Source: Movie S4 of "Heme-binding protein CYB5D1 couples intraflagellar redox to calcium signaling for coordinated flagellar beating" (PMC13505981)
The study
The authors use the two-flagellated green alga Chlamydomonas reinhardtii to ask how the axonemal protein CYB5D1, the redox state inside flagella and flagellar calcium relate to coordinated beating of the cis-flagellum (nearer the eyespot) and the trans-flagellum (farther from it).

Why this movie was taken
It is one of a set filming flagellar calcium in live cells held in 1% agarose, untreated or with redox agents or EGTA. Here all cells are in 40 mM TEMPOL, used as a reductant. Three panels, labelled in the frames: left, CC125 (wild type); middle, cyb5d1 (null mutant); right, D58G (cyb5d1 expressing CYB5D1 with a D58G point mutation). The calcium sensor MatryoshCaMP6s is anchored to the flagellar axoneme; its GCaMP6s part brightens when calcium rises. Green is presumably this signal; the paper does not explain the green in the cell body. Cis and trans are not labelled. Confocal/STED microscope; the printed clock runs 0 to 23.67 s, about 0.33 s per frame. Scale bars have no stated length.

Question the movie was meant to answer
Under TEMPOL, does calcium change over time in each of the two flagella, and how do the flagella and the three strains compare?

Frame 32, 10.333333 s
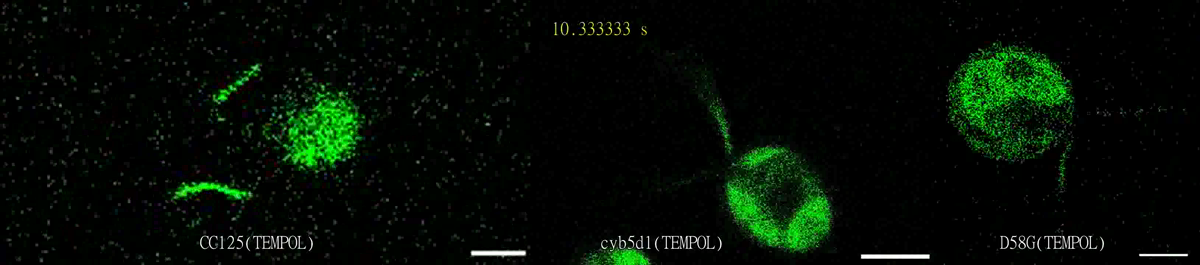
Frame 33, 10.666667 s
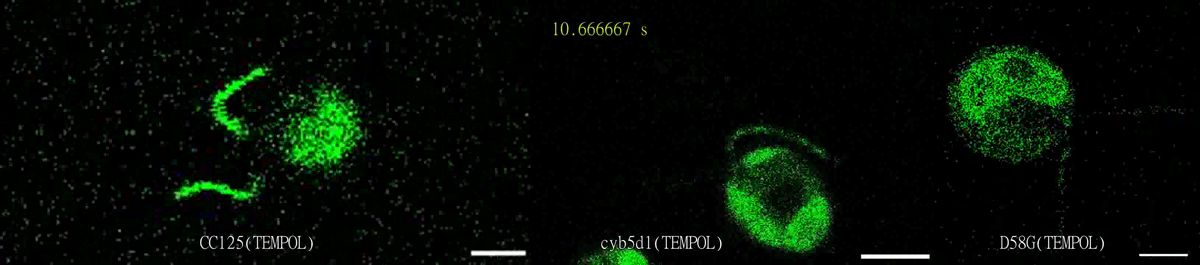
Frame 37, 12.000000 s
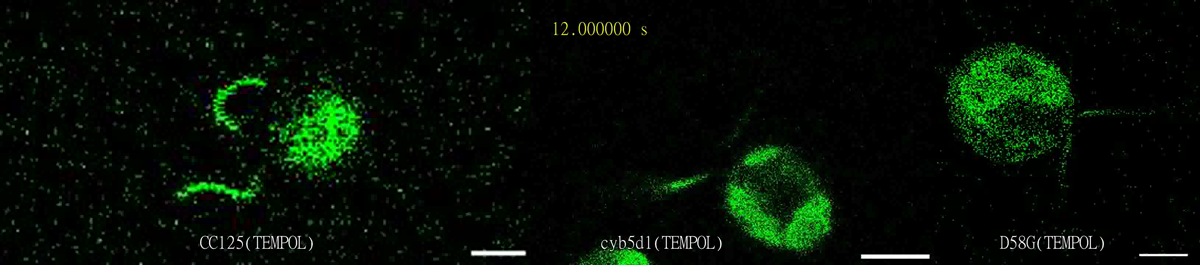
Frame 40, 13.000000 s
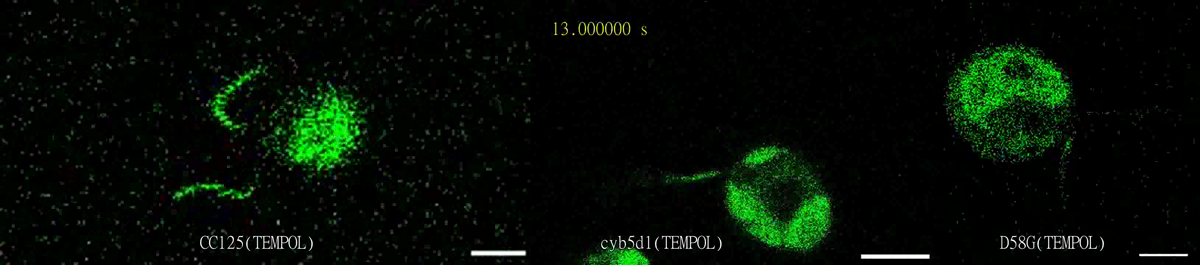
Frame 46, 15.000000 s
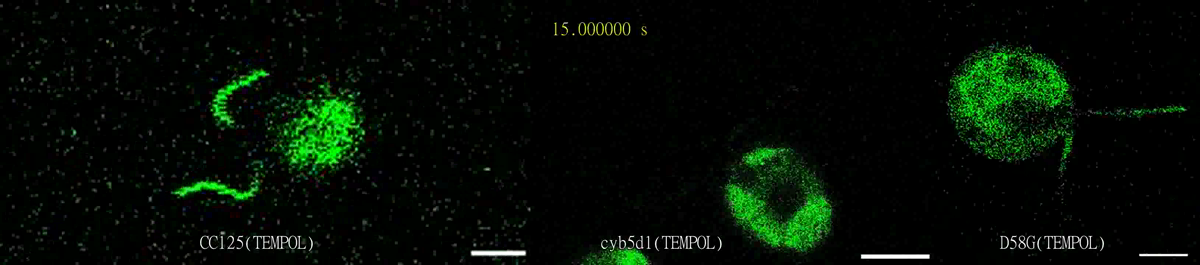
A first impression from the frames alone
Lead and lag between wild-type flagella shift steadily, as in two weakly coupled oscillators with different periods. From the notes and frames: the partner rises about one frame before the hook (10.33 versus 10.67 s), both rise together at 14.67 s, then the hook leads by two frames (18.33 versus 19.0 s). The notes read this as no fixed order. The three events also fit a steady phase slip, with hook intervals of about 4.0 and 3.7 s and partner intervals of about 4.3 s. This would mean each flagellum has its own calcium timer, the hook's being slightly faster (inference). A cis/trans difference in calcium timing would be new and relevant to steering, but neither flagellum is identified. Earlier hook rises are less clear because its shape changes.

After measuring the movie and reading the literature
Calcium lag between two flagella: no steady drift
In one reductant-treated algal cell the calcium flashes of the two flagella start at slightly different and changing times, but the apparent steady shift in which one goes first rests on three events and fails on the rest of the recording, leaving ordinary irregular spiking that is at most partly coupled.

The tests that could decide this, more wild-type cells in TEMPOL, a marked eyespot and a longer trace, are not available. The tests I could run went against the steady drift.

What is seen: in one wild-type cell both flagella flash with calcium. All 3 of 3 quoted events are real steps, several times the frame noise, without matching steps in the cell body. The order does pass from partner-first, to about equal, to hook-first.

What fails: a steady slip must also hold before these events. A line through the last three lags predicts +1.4 and +0.9 s for the two earlier pairs; both measured +0.33 s. One of six main hook rises comes alone while the partner fades. Hook intervals lengthen from about 2.5 to 3.8 s, so there is no single hook period. In favour of the claim, the last three hook rises are evenly spaced, but three ordered lags occur by chance in about one case in three to six. Timed by the outer part of each flagellum, which sometimes lights before the base, the same lags are roughly -1, +3 and -2 frames (inference).

Best reading: irregular spiking, partly coupled or independent. Four of five main partner rises fall within a frame of a hook rise (shift p = 0.017), but with small rises it is 4 of 7 (p = 0.12), and the whole-record correlation is not significant. I cannot separate partial coupling from independence here. Cause is untested, and neither flagellum is identified as cis or trans.

Elsewhere, S3 wild type under oxidant pairs 11 of 11 with one-frame scatter and no drift, and S6 cyb5d1 spikes 13 times on one flagellum, 3 on the other. Comparing S6 with Fig. S10E suggests the movie clock runs about 1.7 times too long: peaks match the plot at the Methods rate of 5.22 frames per second. The quoted periods in seconds are therefore doubtful; the order of events is not.

The paper already reports that TEMPOL disrupts coupling and lowers the trans rate in wild type, with about 53% synchronised spikes. Fig. 6D could not be opened. Independent flagellar calcium rises were published in 2012 and, with paired traces, in 2016. Only the steady slip would be new, and it is not supported.

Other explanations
(1) Two regular clocks with steady slip, as claimed: about 5%. For: last 3 of 3 lags ordered, regular last three hook onsets. Against: back-prediction fails for 2 of 2 earlier pairs, lone hook spike, changing hook intervals, tip-based order irregular; three ordered lags arise by chance in about 1 in 6 (whole-frame lags with ties allowed) to 1 in 3 (no ties, either direction).
(2) Fully independent irregular trains: about 30% (inside the best explanation). For: weak whole-record correlation, p = 0.12 with small rises. Against: main-event coincidences, p = 0.017.
(3) Sampling jitter around simultaneous spikes: about 3%. One-frame lags are not resolvable (S3 pairs scatter by one frame); cannot explain the two-frame lag at frames 56-58 or the lone spike at frame 14.
(4) Movement or focus: about 2% as sole cause. Hook changes shape, for example straight at 32 and curved at 33, so hook onset there is less secure; partner is nearly fixed yet steps. Without a reference channel it is not fully excluded.

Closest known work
PMC13505981 (source, opened): same movie; disrupted coupling and cis/trans rate difference already reported; no lag-drift analysis found. PMC5111745 (opened by passage; nearest independent paper): after hypo-osmotic shock both flagella of a cell spike repeatedly without coinciding, trace representative of 15 cells (its Fig. 6c), each flagellum an independent compartment; differs in stimulus, no drift. PMC3555763 (opened in full, 2012 abstract): each flagellum can raise calcium independently. PMC8318260 (review, opened by passage): cites Collingridge 2013 for independent rises and Fort 2021 for localised or propagating ones; neither primary paper opened. PMC3679542 (opened by passage): calcium-dependent gliding, no paired spike timing seen. PMC3973360 (abstract only): lag and slip of beating, a different rhythm. Left as new: only the steady slip of calcium timers, which is not supported.

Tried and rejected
Frozen tail: outside the window. Every-12-frame difference bumps: probably codec keyframes (inference); not used as spike evidence. Gain: cell body has no matching steps but drifts slowly upward. Hook autocorrelation has only a weak repeat near 13 frames (0.09). A check S3 wild-type mask caught cell body, redone in a check. Main-movie D58G right flagellum was not captured by my mask (flat trace although visibly bright at times) and is not used. S3 D58G gave too few pairs.

